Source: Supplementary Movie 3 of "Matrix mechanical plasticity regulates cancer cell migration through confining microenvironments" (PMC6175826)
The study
The authors embed human MDA-MB-231 breast cancer cells in 3D hydrogels of alginate interpenetrated with reconstituted basement membrane. The gels have similar stiffness (about 1.8 kPa) and pores under 40 nm, but differ in plasticity, meaning how much deformation stays after a force is removed. They test whether plasticity affects cell behaviour.

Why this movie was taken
It shows many cells in the high-plasticity gel with vehicle alone (no inhibitor), for comparison with a low-plasticity gel. Cells were stimulated with 50 ng/mL EGF. Red is RFP-LifeAct, which labels actin. The software tracks cell centroids; the white squares and white lines appear to be centroid markers and tracks, and lines are already drawn in the first frame. Single panel: a 3D view of a confocal stack spanning 40 µm, in a box with a grid. One stack every 10 min; the printed clock runs from 0 to 14 h 40 min. Scale bar 50 µm.

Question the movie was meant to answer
Do cells in this gel change position over the recording, how many do, and how far?

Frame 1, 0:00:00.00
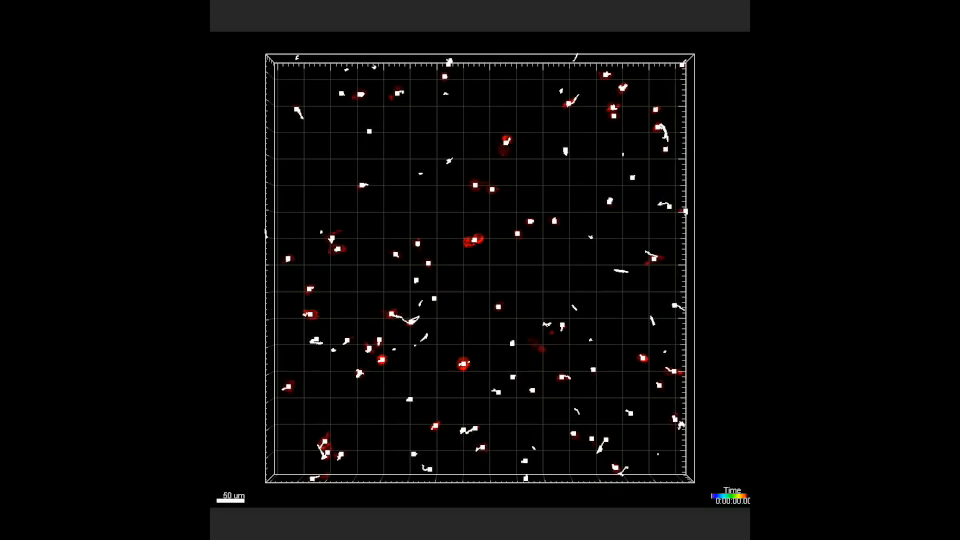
The cells here are invasive human breast cancer cells, scattered singly or in small groups through a gel they cannot simply slip through: its pores are under 40 nm, while a cell body and its nucleus measure micrometres. Mammalian cells lack enzymes that digest alginate, so a migrating cell would probably have to force open a path, pushing with actin polymerisation and pulling or squeezing with actomyosin. In a plastic gel, part of each deformation persists after the force stops, so repeated protrusions could in principle widen a channel; in an elastic gel it would spring back. EGF, known to drive actin-based protrusion and motility in these cells, supplies the stimulus. With only vehicle added, this recording shows the uninhibited behaviour.

At time zero most cells whose shape can be made out are compact and rounded. LifeAct outlines a cortical actin ring in one bright cell below the centre, and a bright pair near the middle may be touching neighbours or recent daughters. A few cells, such as one near the right edge, look more irregular or extended. LifeAct brightness varies widely, probably through uneven expression and depth. No migration can be read yet: the lines already drawn, mostly short with a few near 50 µm, may be whole-recording tracks, so displacement must be judged from later cell positions.

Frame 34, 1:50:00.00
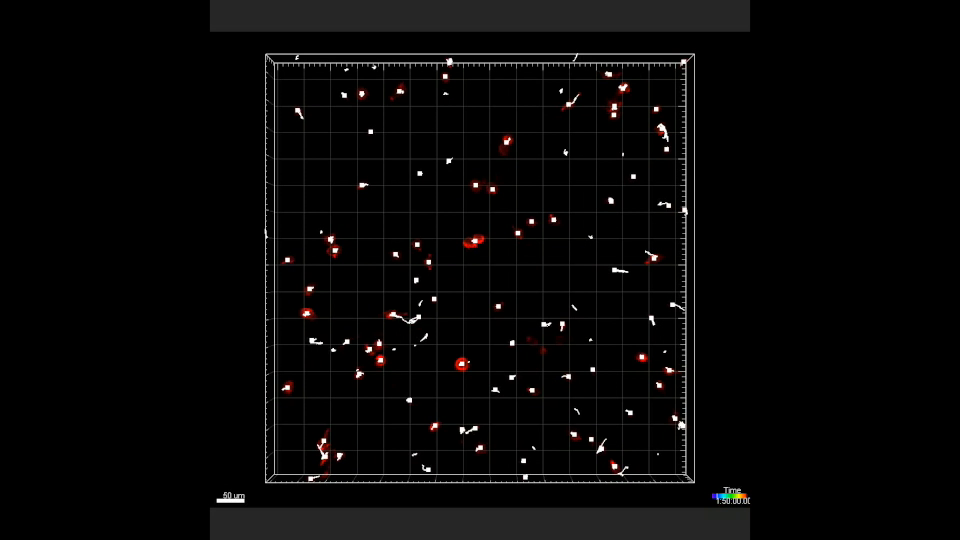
Over nearly two hours most cells hold their place while a few travel, so motility in this population is uneven from the start. The lower-right cell that began with a bright actin patch shifts steadily by about 13 µm, roughly a cell diameter, and its LifeAct dims as it goes. A tracked object nearer the lower-right corner covers about 15 µm between 1:00 and 1:20, yet carries almost no LifeAct; one on the long left-centre track advances about 16 µm. They follow lines that were already drawn, which supports reading these as whole-recording tracks. The field as a whole does not drift, so the typical 2 µm shift elsewhere is probably shape fluctuation or tracking noise.

From about 0:50 one upper-right cell stretches: a faint LifeAct spot appears some 30 µm ahead of its centroid, at the far end of its line, and a tail extends behind. This is probably the tip of a thin protrusion; the body has not followed. The bright cell below the centre changes from a less regular outline to a broad, even cortical ring, probably through cortical tension, with no division visible. The lower-left group keeps its elongated actin extensions, and the central pair stays joined and nearly stationary.

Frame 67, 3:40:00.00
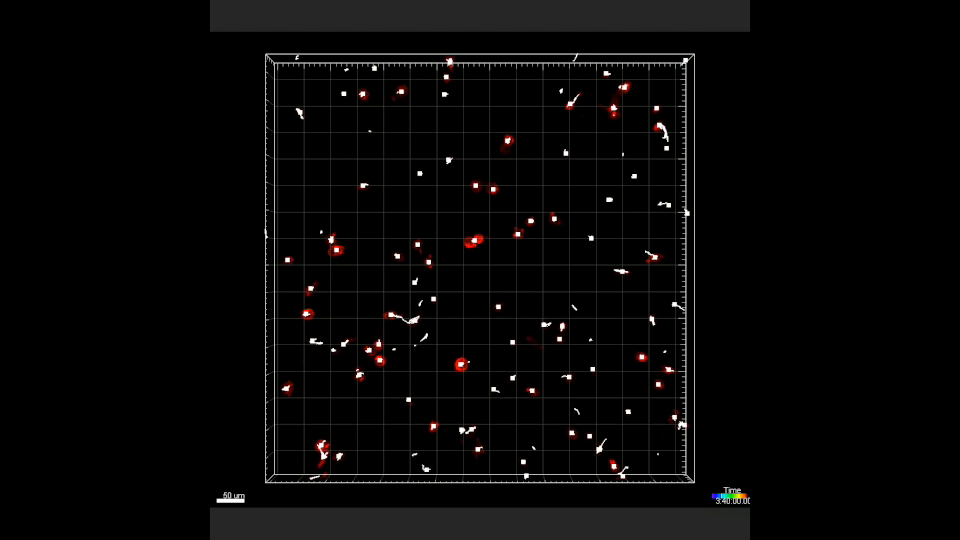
Motility stays uneven and intermittent: most cells only fluctuate around fixed positions, and the lower-right cell that led earlier has nearly stopped, with its LifeAct down to about a fifth of its starting level by 2:40. One tracked object at the right advances about 14 µm along its line. The one on the long left-centre track instead doubles back by about 9 µm, so direction is not fixed in this gel. An upper-right cell on a curved line only returns to where it sat at the start after a brief excursion around 1:50, which is shape fluctuation rather than progress.

The stretched upper-right cell pulls in its rear tail between 2:40 and 3:40, while the LifeAct spot ahead of it persists. Its centroid barely moves, so a leading protrusion can be held for hours before the body follows, if it does.

In the lower-left group, one cell withdraws its upper actin extension between 2:30 and 2:50 and becomes more compact, its centroid shifting about 10 µm toward its neighbour. Actomyosin contraction probably pulled it in, so part of this displacement may be shape change. The bright cell below the centre loses its even ring, concentrates actin on its lower-left side, then restores the ring without travelling or dividing, which weakens mitotic rounding as the earlier explanation.

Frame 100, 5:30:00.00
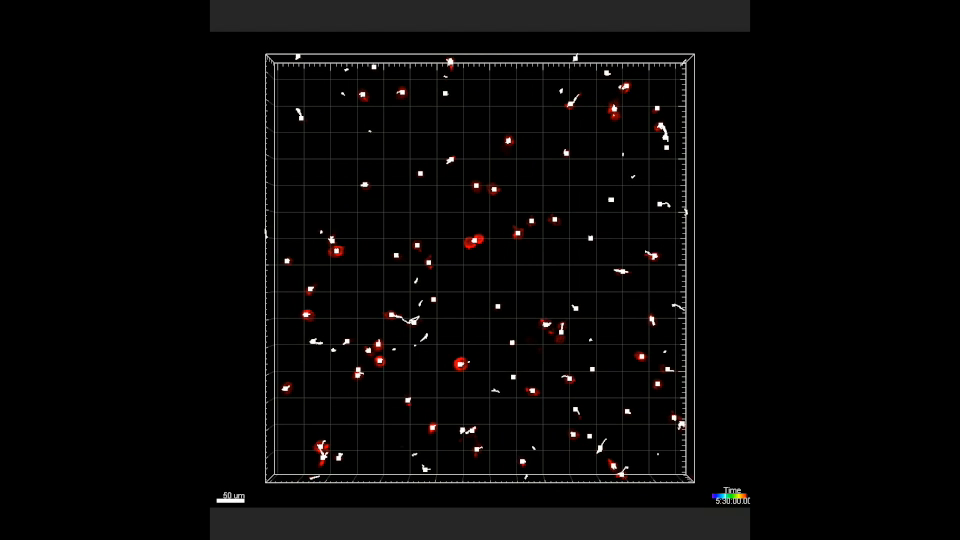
Most cells still hold position, and the few displacements come from different objects than before, so motility in this gel looks episodic. The largest is at the right edge, where a tracked object that had sat still for four hours covers about 20 µm between 4:00 and 5:20 and leaves the imaged volume. Another at the right crosses about 16 µm along its drawn line, and one near the upper-left corner moves about 10 µm. None shows clear LifeAct, so their driving protrusions cannot be judged. The lower-right cell and the tracked objects on the long left-centre track have paused.

Actin keeps remodelling without travel. Right of centre, a small group loses a faint elongated actin streak while brighter patches appear from about 4:20 near its tracked positions, probably as cells extend, retract or shift in depth; its markers drop out and reappear, so their jumps are not reliable migration. The lower-right cell regains LifeAct and brightens on one side from about 4:40 but hardly moves, showing that polarised actin alone is not sufficient. The bright ringed cell and the central pair also stay put, with no visible division.

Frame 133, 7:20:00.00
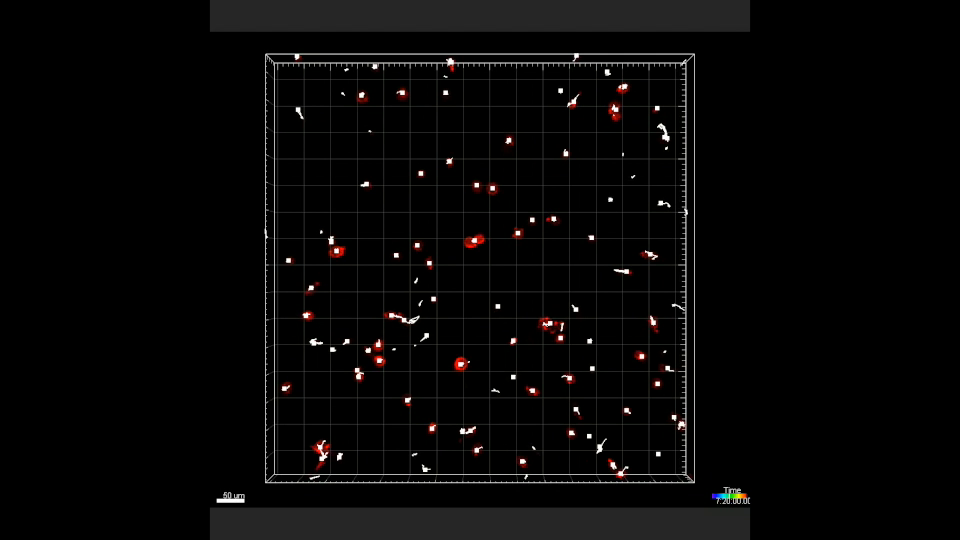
Motility remains a minority, stop-and-go behaviour, and individual cells can pause and restart. A tracked object on the long left-centre track, paused earlier, resumes and advances about 17 µm toward the actin-rich cell at the track's end. At the right, one short-track object gains about 7 µm, then stalls. The upper-left object shifts about 15 µm to the opposite end of its line, doubling back to where it began, perhaps along space it had already opened. In the upper right, a cell loses its LifeAct while its marker slides about 13 µm along a curved line by 6:50; only a neighbouring marker remains afterwards, so its fate is unclear.

At the right edge, one LifeAct-positive cell moves about 8 µm with actin extending on its leading side, and the stretched upper-right cell now creeps about 7 µm toward the spot it has held ahead of it. Both fit protrusion leading the body. By contrast, a left-side cell regrows the actin-rich process it showed earlier while its centroid barely moves, so probing does not guarantee translocation. In the right-of-centre group LifeAct roughly doubles as patches join around one body. The lower-left group remains spread and protrusive; the ringed cell and central pair stay put.

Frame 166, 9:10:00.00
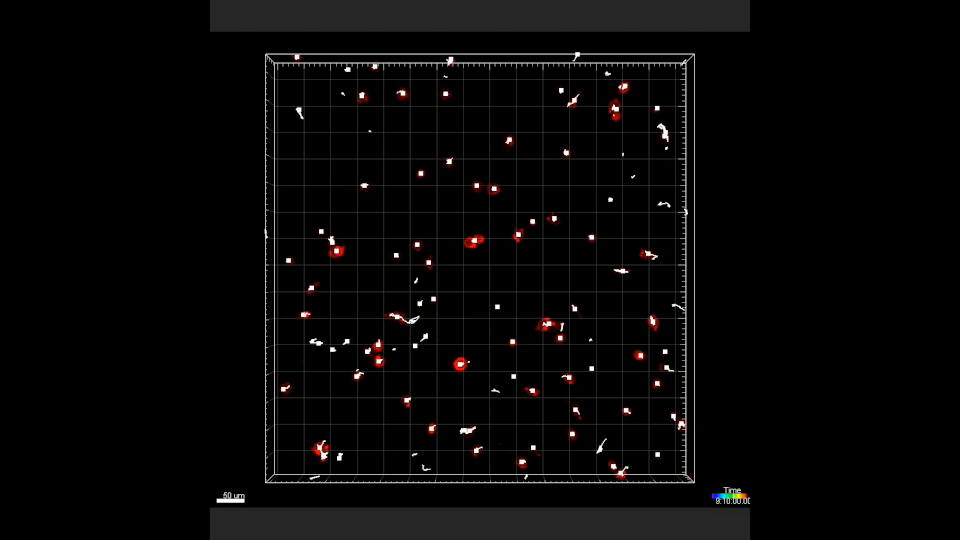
Most cells remain in place, and the main activity is rearrangement of cell shape, so remodelling still outpaces travel. On the long left-centre track, the mobile object keeps its own marker as it closes in step by step until 8:40; by 9:00 one centroid replaces the two, and LifeAct forms a more continuous elongated body. Two cells have probably come into contact, although the software may simply be counting them as one. At the left, another tracked object moves about 10 µm.

Probing is repetitive. Below the right-edge cell, an actin-rich process is out at 8:00, in at 8:20 and out again at 8:40, while the centroid stays almost still. The lower-left group loses its lower actin extension between 7:20 and 7:40, consistent with contractile retraction. Actin in the right-of-centre group gathers into one broader cell-like body beside a compact round neighbour. The round cell near the left edge shrinks from about 20 to 15 µm across and dims, as if shrinking or leaving the imaged depth.

At the right, an object on a straight track slips back about 9 µm, probably reusing space already opened. The right-edge cell moves only about 3 µm despite actin on its leading side. The ringed cell and central pair stay put, with no visible division.

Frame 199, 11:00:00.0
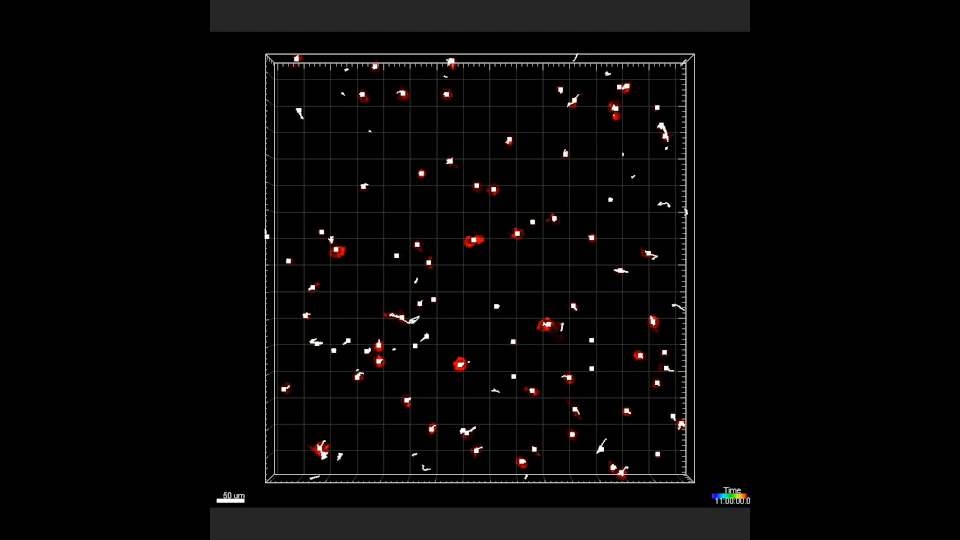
This is the quietest stretch for travel so far: the typical tracked position changes by only about 1 µm and none by more than about 8 µm, although protrusion and retraction continue. Below the right-edge cell, the probing cell again pushes out an actin-rich process, roughly 15 µm long by about 9:40. It shortens by 10:00 and is gone by 10:10–10:20, while the centroid stays almost in place. Actin polymerisation probably drove the probe and contraction or loss of adhesion withdrew it; any channel left in the gel is invisible here. In the lower right, another cell with actin toward one end shows a faint extension at the opposite end, also without advancing, suggesting unstable polarity. The lower-left group spreads sideways again, so its compaction was temporary.

The compact round cell beside the right-of-centre body loses most of its LifeAct between 10:40 and 10:50, leaving only a dim halo in the same place. Loss this sudden, without sideways movement, fits death with leakage of the reporter better than migration, though no death marker is present. The round cell near the left edge keeps shrinking and dimming more gradually.

The joined body on the left-centre track shifts its centroid about 8 µm late on, but changing shape could explain this. The ringed cell's cortex becomes less even, but it and the central pair stay put.

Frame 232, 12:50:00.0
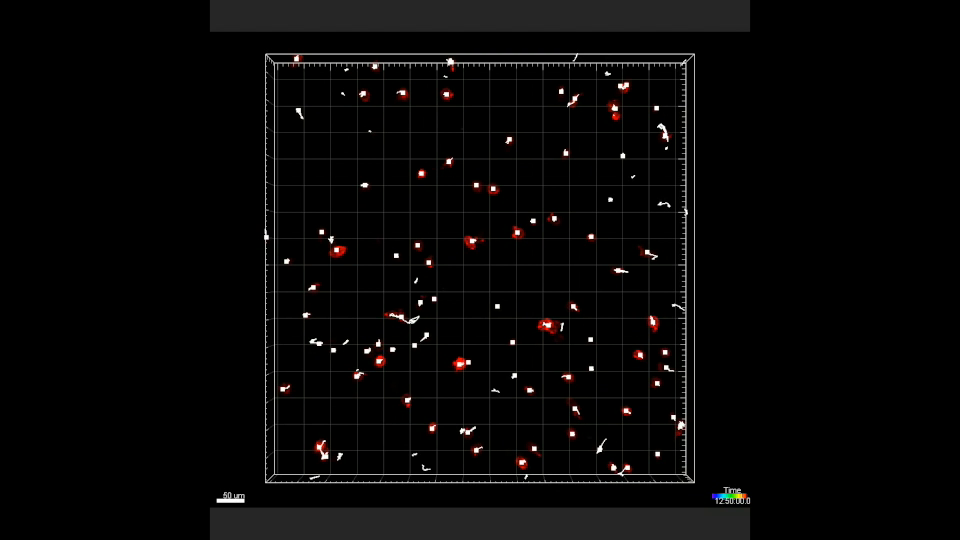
Sudden LifeAct loss dominates this interval, while few cells travel. In the central pair, the right-hand lobe vanishes between 11:30 and 11:40, leaving a thin, faint process beside a left-hand body that neither grows nor brightens. The upper of two stacked left-side cells goes dark between 12:10 and 12:20 while its marker stays put. At the lower border, a bright body disappears between 11:20 and 11:30; its marker jumps about 12 µm in that step to a weaker LifeAct body at the other end of its line, so this is probably loss of one body beside another rather than a true advance. Disappearing in place within ten minutes is faster than cells move here, which makes death with loss of the reporter a likely cause; retraction or a shift in depth remains possible. As only one centroid was tracked, the pair could also have been one bilobed cell.

The round cell near the left edge has also gone dark, but after hours of gradual shrinking, so a different cause, such as slow exit from the imaged depth, is possible. The lower-left group withdraws its side extensions by 11:40, again consistent with contraction.

The ringed cell keeps about the same size, but its outline roughens and its ring becomes less distinct; a second marker beside it lacks clear actin, so division cannot be inferred.

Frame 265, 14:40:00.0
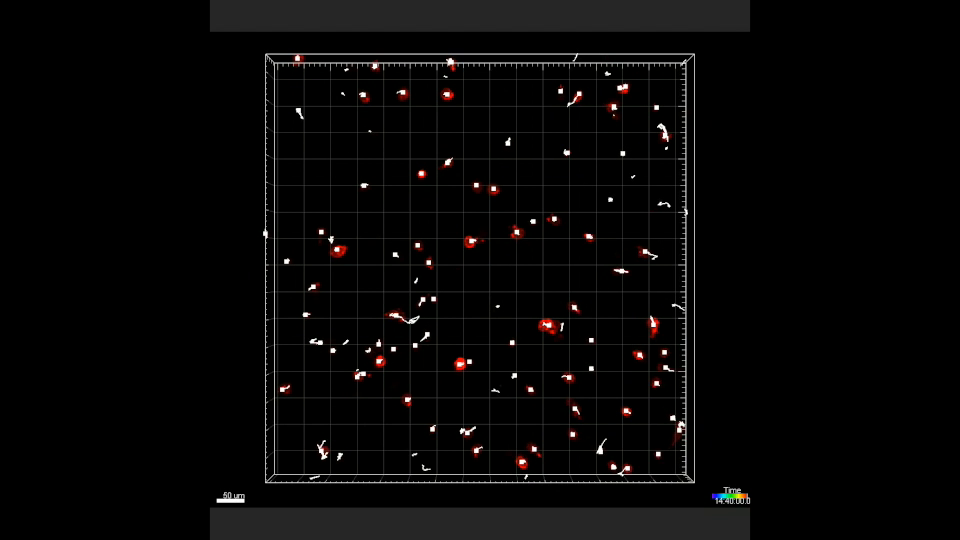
Most cells hold position at the end, but one slow traveller completes its move. The stretched upper-right cell shifts about 12 µm to the end of its line, and by 14:30 its body has reached the faint LifeAct spot that marked this point since the first hour. A protrusion seems to have been held ahead while the body crept after it, about 27 µm in all. A cell at the right border sends out a process about 25 µm long from 13:10 and its centroid shifts about 10 µm in the same direction, so the process leads, although elongation alone could move the centroid. The right-side cell above it elongates from about 13:20 with little centroid movement.

Actin loss continues. The lower-left group's bright body vanishes between 12:50 and 13:00, and a compact body beside another upper-right cell fades over 14:10–14:30; death is likely for the abrupt loss, with movement in depth not excluded. The ringed cell remains bright and undivided.

Over the whole movie, motility is real but sparse, and it declines: typical net displacement falls from about 5 µm in the first half to 2.5 µm in the second, while total LifeAct signal rises by over 80%. Polymerisation probably opens paths that the plastic gel retains, but gel deformation is unseen.

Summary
The gel's pores are far smaller than a cell, so movement probably requires actin-driven protrusions to open space and contraction to pull the body in. In basement-membrane gels, the same cell line is reported to widen pores by protrusions that permanently deform the matrix (PMC9523704). EGF supplies a motility signal. Over 14 h 40 min most cells stay near their starting sites while remodelling actin, and the travellers take turns. A lower-right cell moves about 13 µm by 1:50, then nearly stops; a right-edge object covers about 20 µm at 4:00–5:20 and leaves the field; others at the right and left-centre advance 10–17 µm and pause or reverse. The clearest LifeAct-positive traveller, in the upper right, shows a faint spot some 30 µm ahead from about 0:50 and reaches it by 14:30. Other protrusions lead nowhere: a process near the right edge extends and retracts repeatedly. Travel declines with time, and in the last four hours several compact bodies lose LifeAct suddenly. Channels, adhesions and contractile forces are not visible.

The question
Yes: cells do change position, but those moving more than a cell diameter are a minority. About 80 markers are present at any time. Of 100 tracks lasting at least 20 stacks, about 22 end more than 10 µm from where they began, 11 more than 15 µm and 3 more than 20 µm; the median is about 5 µm. The farthest clear LifeAct-positive traveller ends about 27 µm away, and the right-edge cell about 20 µm. Longer drawn lines, up to almost 60 µm, can join more than one body. The ringed cell and central pair shift only a few micrometres. The count is uncertain because markers drop out, merge, jump when a neighbour fades or lack LifeAct, and movement in depth is hidden. Measured the same way, the low-plasticity vehicle movie (Supplementary Movie 2) has only 3 of 139 tracks beyond 10 µm and none beyond 15 µm. That fits plasticity permitting movement, but it is one field per gel.

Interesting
First, motility falls while actin signal rises. Net displacement halves between the two halves of the movie (about 5 to 2.5 µm), while total LifeAct rises by over 80%, mostly by 10:40. EGF depletion or receptor desensitisation, or cells settling after stimulation, could explain the decline; reporter expression, spreading or depth could explain the rise. Brighter cells also slow, so better centroids alone do not explain it. Confidence in the trend is moderate, in its cause low. Re-adding EGF late and a second constitutive fluorophore would test this.

Second, actin-rich processes often extend without the body following, yet one cell seems to have held a leading tip for over 13 hours and then reached it. Stable adhesion at the tip, contractility or passage of the nucleus may decide which protrusions succeed. I am confident in the mismatch, not its cause. Imaging nucleus, myosin and adhesions together, with beads in the gel, would help.

Third, at least five compact bodies lose LifeAct late in the movie (10:50, 11:30, 11:40, 12:20, 13:00), each mostly within one ten-minute step and usually in place. Death with leakage is the likeliest reading, perhaps from phototoxicity; the left-edge cell instead fades over hours. Confidence in the losses is high, moderate to low in the cause. A viability dye and deeper stacks would distinguish these.

